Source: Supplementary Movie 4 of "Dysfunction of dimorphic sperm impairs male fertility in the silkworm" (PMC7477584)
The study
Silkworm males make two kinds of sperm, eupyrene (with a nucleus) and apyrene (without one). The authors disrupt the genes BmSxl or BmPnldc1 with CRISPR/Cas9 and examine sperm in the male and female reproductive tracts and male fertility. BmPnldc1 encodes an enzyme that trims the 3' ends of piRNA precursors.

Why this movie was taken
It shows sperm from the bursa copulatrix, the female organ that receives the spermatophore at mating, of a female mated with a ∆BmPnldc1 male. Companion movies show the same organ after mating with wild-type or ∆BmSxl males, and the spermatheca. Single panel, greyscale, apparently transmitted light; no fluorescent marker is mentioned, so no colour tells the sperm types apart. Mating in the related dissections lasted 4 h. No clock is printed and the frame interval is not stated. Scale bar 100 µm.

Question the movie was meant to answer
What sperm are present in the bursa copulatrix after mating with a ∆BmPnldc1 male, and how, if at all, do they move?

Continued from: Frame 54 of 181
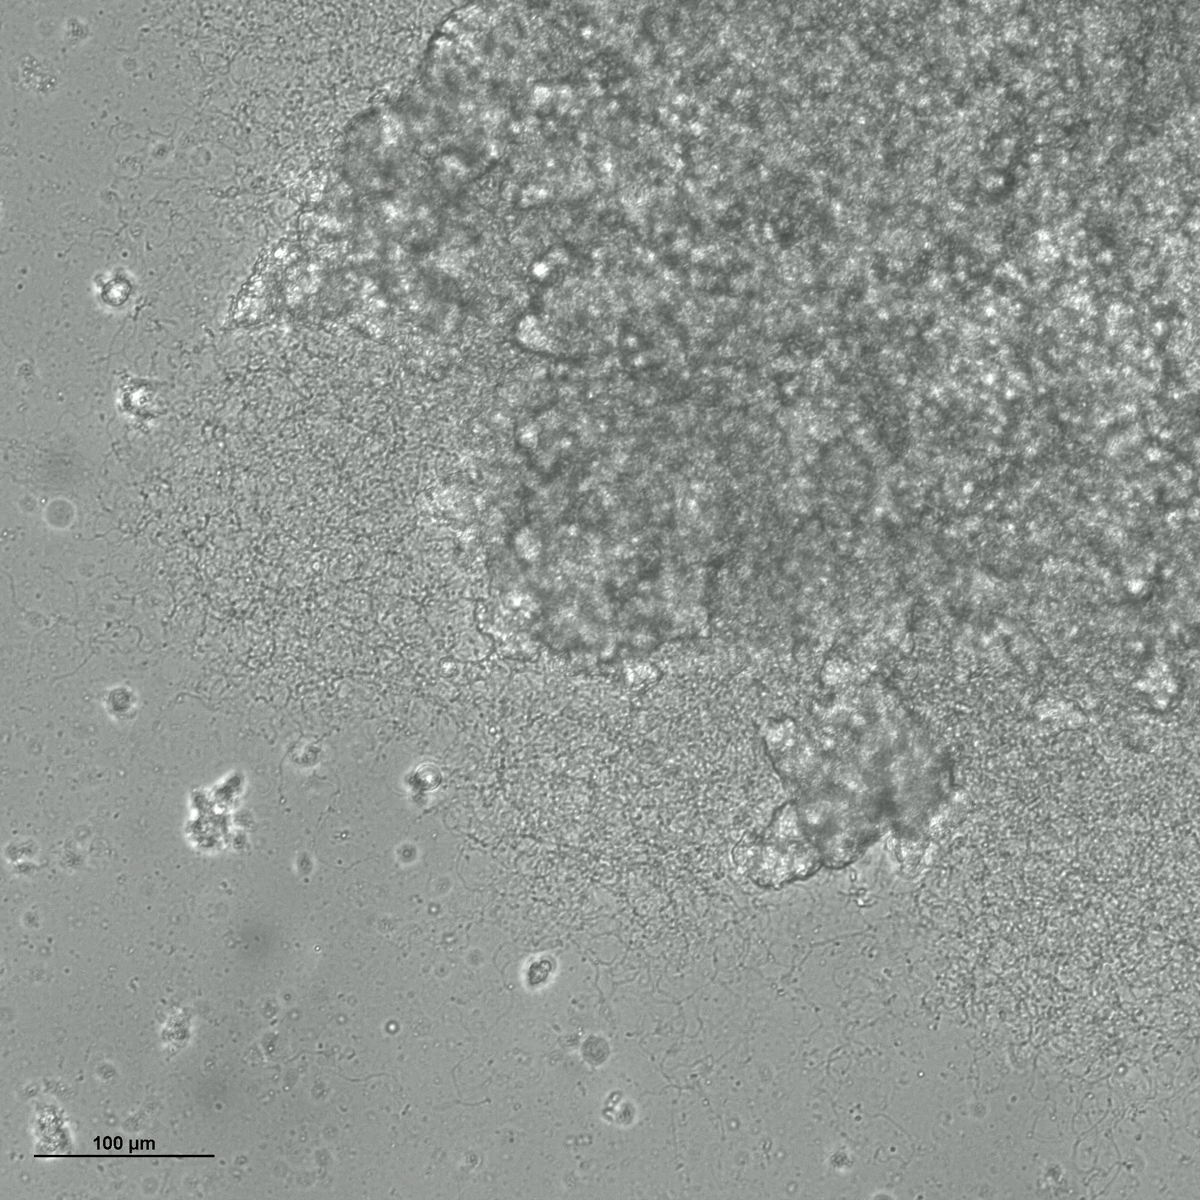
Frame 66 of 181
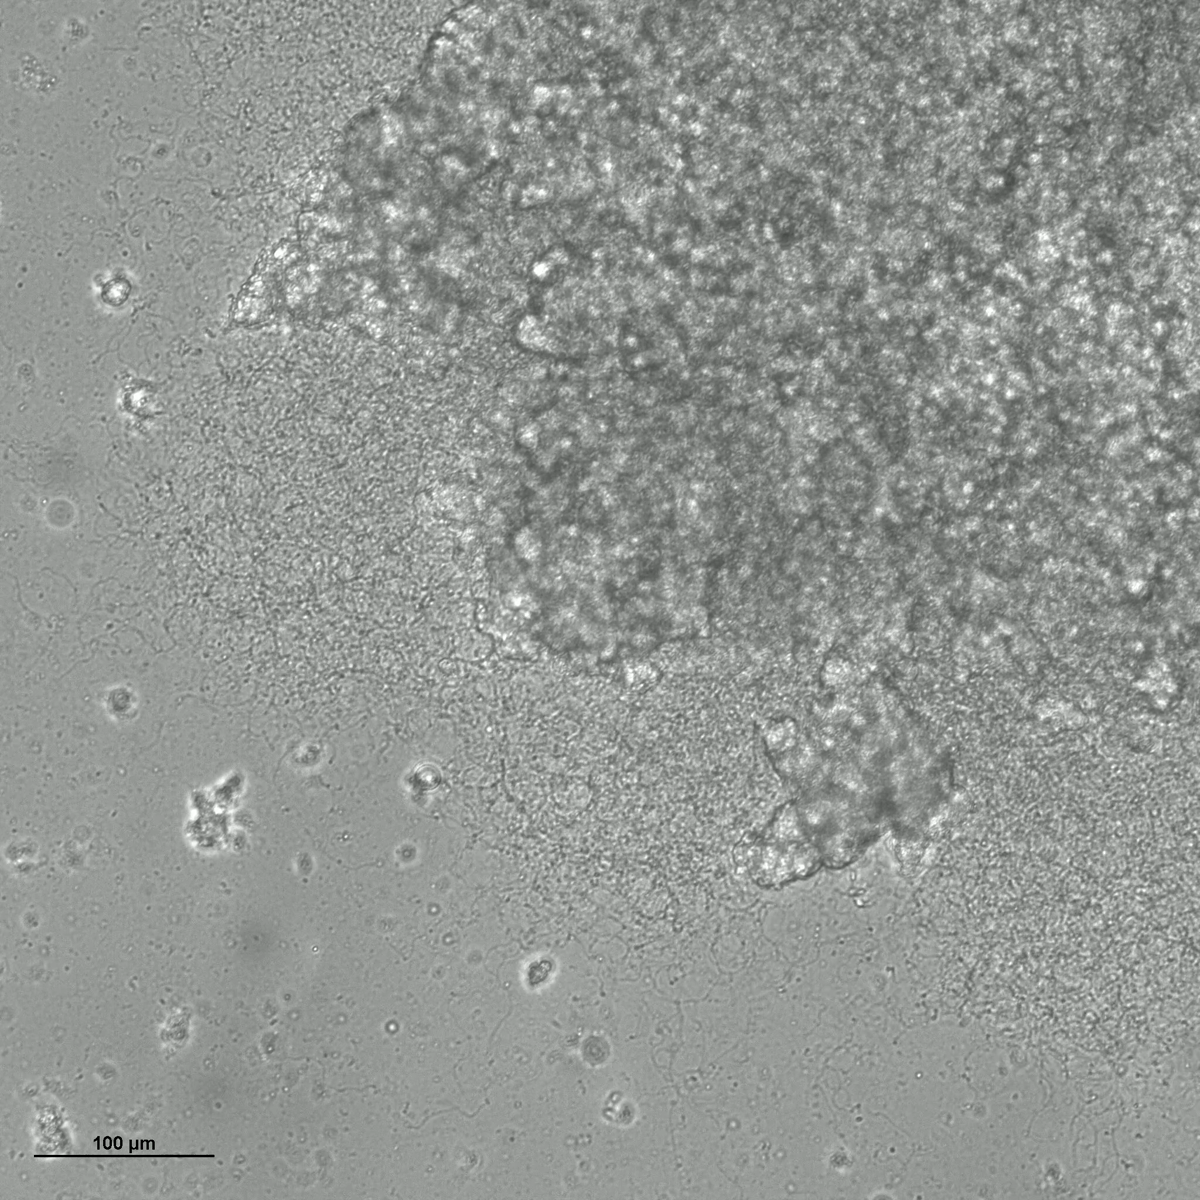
The sperm keep bending without coordinating over any distance: threads more than about 10 µm apart move almost independently, and their motions average to nearly no net displacement. That probably explains why so much beating moves the population so little, since flagella pushing in different directions largely cancel one another. The slanting thread beneath the rounded body is gone, and a thin filament now curves from the fluid there into the felt. On the body's other side, threads reach into the fluid from the felt margin. Some may be the same sperm in new positions, or ones that came into focus.

A small bright granule within the felt has shifted by about 2 µm, while the rounded body and its smaller neighbour in the fluid have stayed put. That fits local jostling by flagella better than a current. At this scale viscosity overwhelms inertia, so an object stops as soon as the push ends, which would also explain why the rounded body stayed where its earlier nudge left it.

The felt around the detached clump shows no net spread, and the clump visibly releases no bundle.

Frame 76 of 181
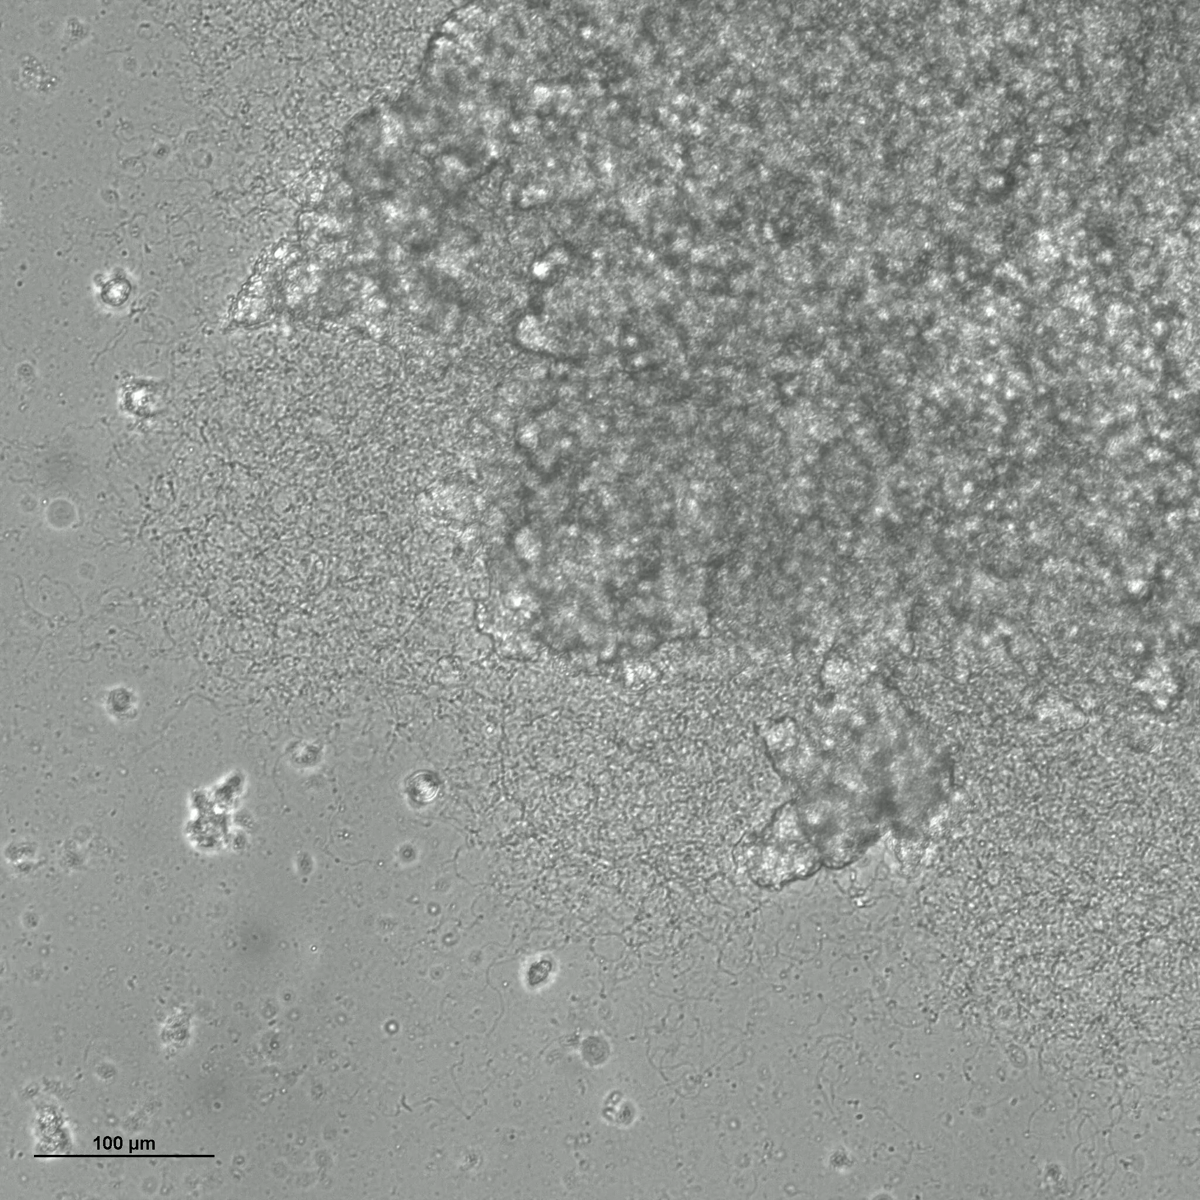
The beating sperm now seem to be turning the rounded body at the fringe as well as pushing it. Its bright centre and the granular material on its fluid-facing side give way in stages to a compact, striped face, and it shifts a few micrometres along the felt margin, away from the main clump. A roll in place would explain the new face. The smaller body nearby and the bright granule in the felt stay put, so neither drift nor a shared current fits. Probably flagella touching or attached to one side exert an off-centre force, although a change in the body's own shape could contribute. My earlier reading of its shift as an isolated nudge is weakened, because it has been moved again.

Threads above the body have rearranged, leaving clearer fluid there, while a long filament below keeps nearly the same arc, so activity remains uneven among these sperm or along their length. The clumps hold their outlines, and the work done by the sperm still produces local jostling without dispersal.

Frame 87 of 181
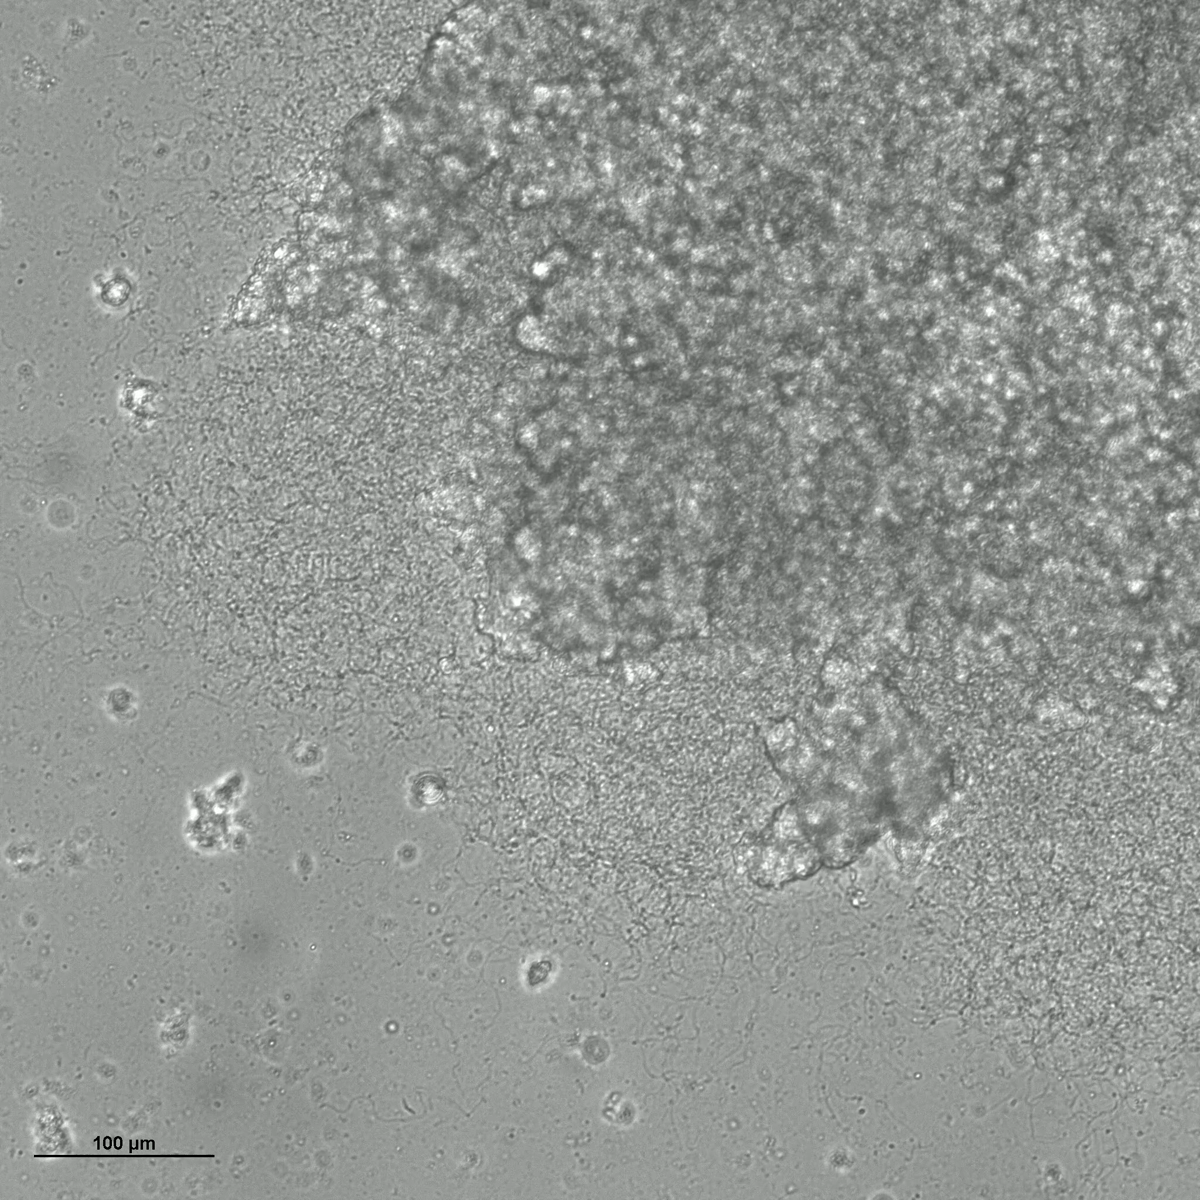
The sperm now appear to be drawing the rounded body back toward the felt. It shifts about 2–3 µm that way in a series of small steps, while the smaller body and the bright granule nearby stay almost in place, again ruling against drift or a shared current. It keeps its striped face, with the bright part lying a little more to the felt side, so this is mainly a translation with at most a slight roll. The gradual pace suggests a sustained force rather than one knock. Flagella merely bumping it from within the felt should push it outward, so a pull from sperm stuck to its surface is probably involved, although out-of-focus sperm could be pushing from the fluid side.

The long filament beneath the body, which had kept its arc, has left that fluid or the focal plane, so my impression of weak activity there may not hold. Above the body, threads reappear in fluid that had cleared. The sperm thus keep re-exploring the same fringe, while the felt margin and clumps show no lasting spread or bundle release.

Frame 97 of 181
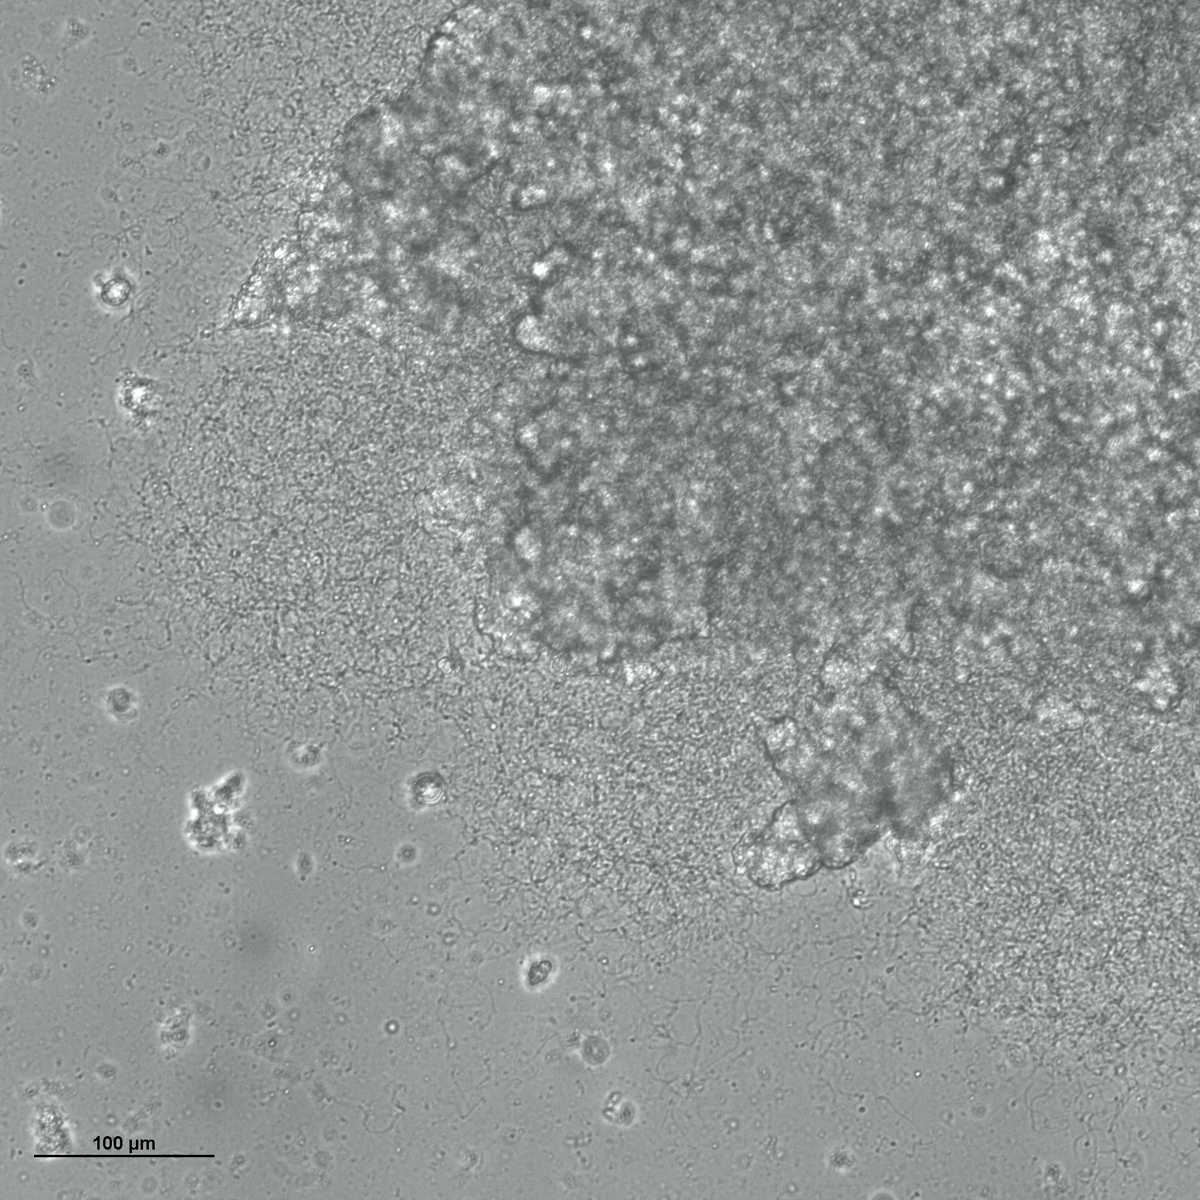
The sperm go on beating locally, but this time their pushes and pulls leave the rounded body in place. Threads along the felt beside it have rearranged, and a darker, bent thread now runs through the felt above it. The thread bowed out at the margin below it is still there, but has drawn into a narrower, kinked curve, as a flagellum held at its ends might while bending actively. The bright granule in the felt has moved about 2 µm, while the smaller body in the fluid has not moved, so independent flagella remain a better explanation than flow.

The rounded body keeps its striped face with only a subtle change in shading, which a slight roll or focus change could produce. Its position probably depends on which flagella touch it at a given moment, with many weak forces usually cancelling. It may also be held by sperm or the glass, so a tether remains possible but is not shown.

Motility shows no obvious decline so far, yet the felt margin has made no lasting advance and no bundle visibly leaves the clumps.

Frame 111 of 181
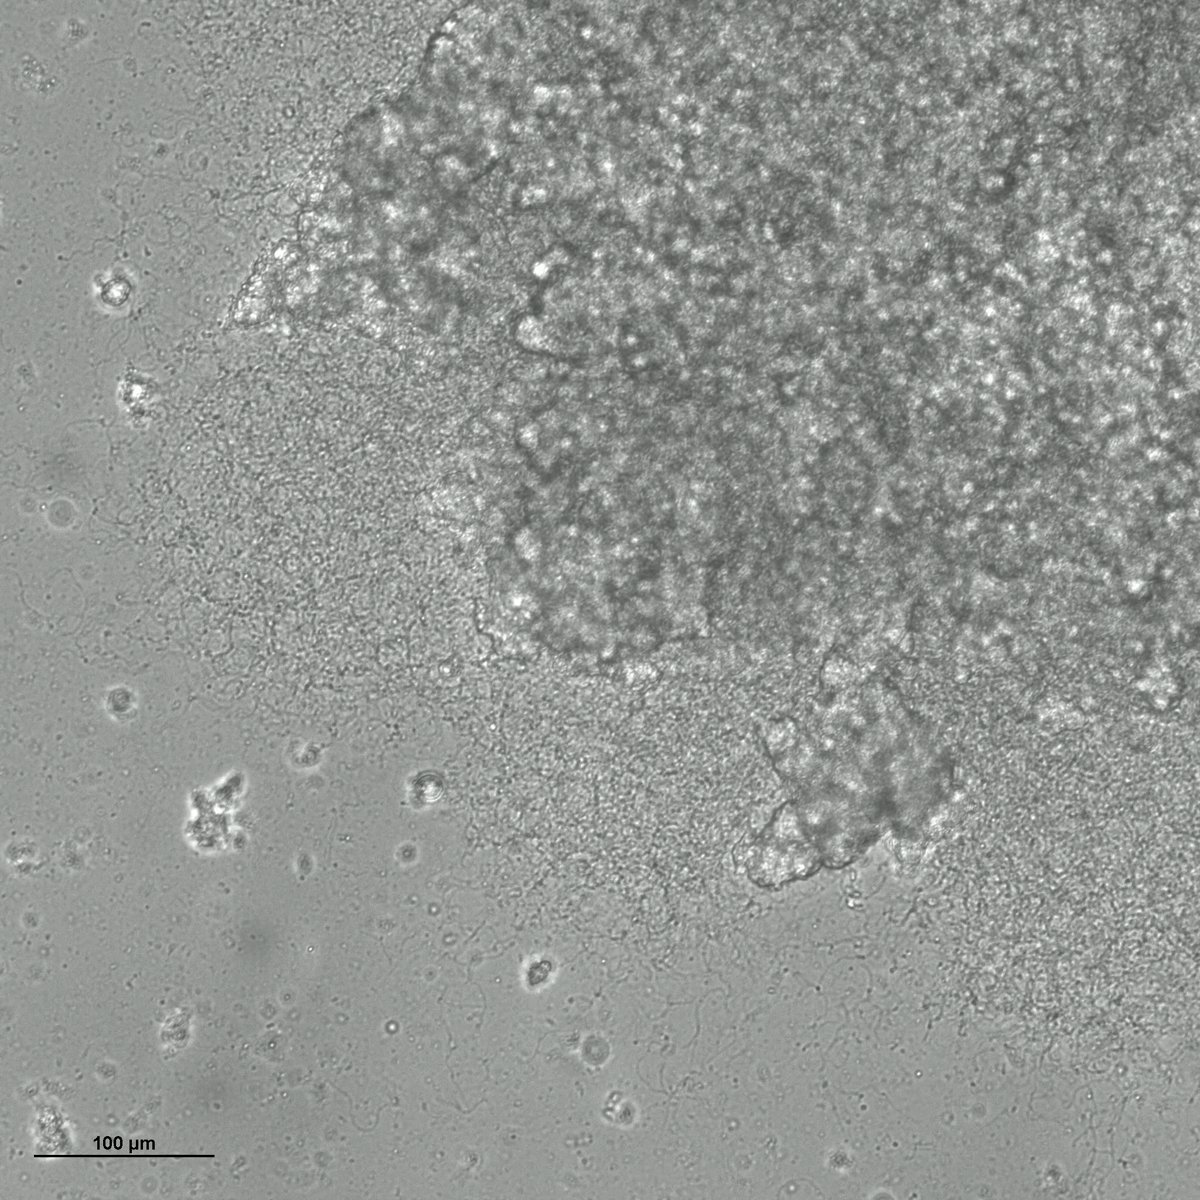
The sperm keep reshaping the felt, and the rounded body now seems to rock rather than travel. Its centre moves by only about 1 µm, but the granular material on its fluid-facing side stands out more clearly again beside the striped face. A partial roll back would explain this, and it suggests the earlier turn was reversible, as expected if flagella pull on different sides at different moments. A slight focus change or deformation of the body could also contribute. The smaller body and the bright granule hold their places, so a current remains unlikely.

The bent dark thread in the felt above the body no longer follows a continuous course, and farther along the margin a curved filament now borders the fluid. Flagella bending through the focal plane would probably give such broken, changing outlines. The sperm are therefore still active, but the felt gains no lasting ground and the clumps visibly release no bundle.

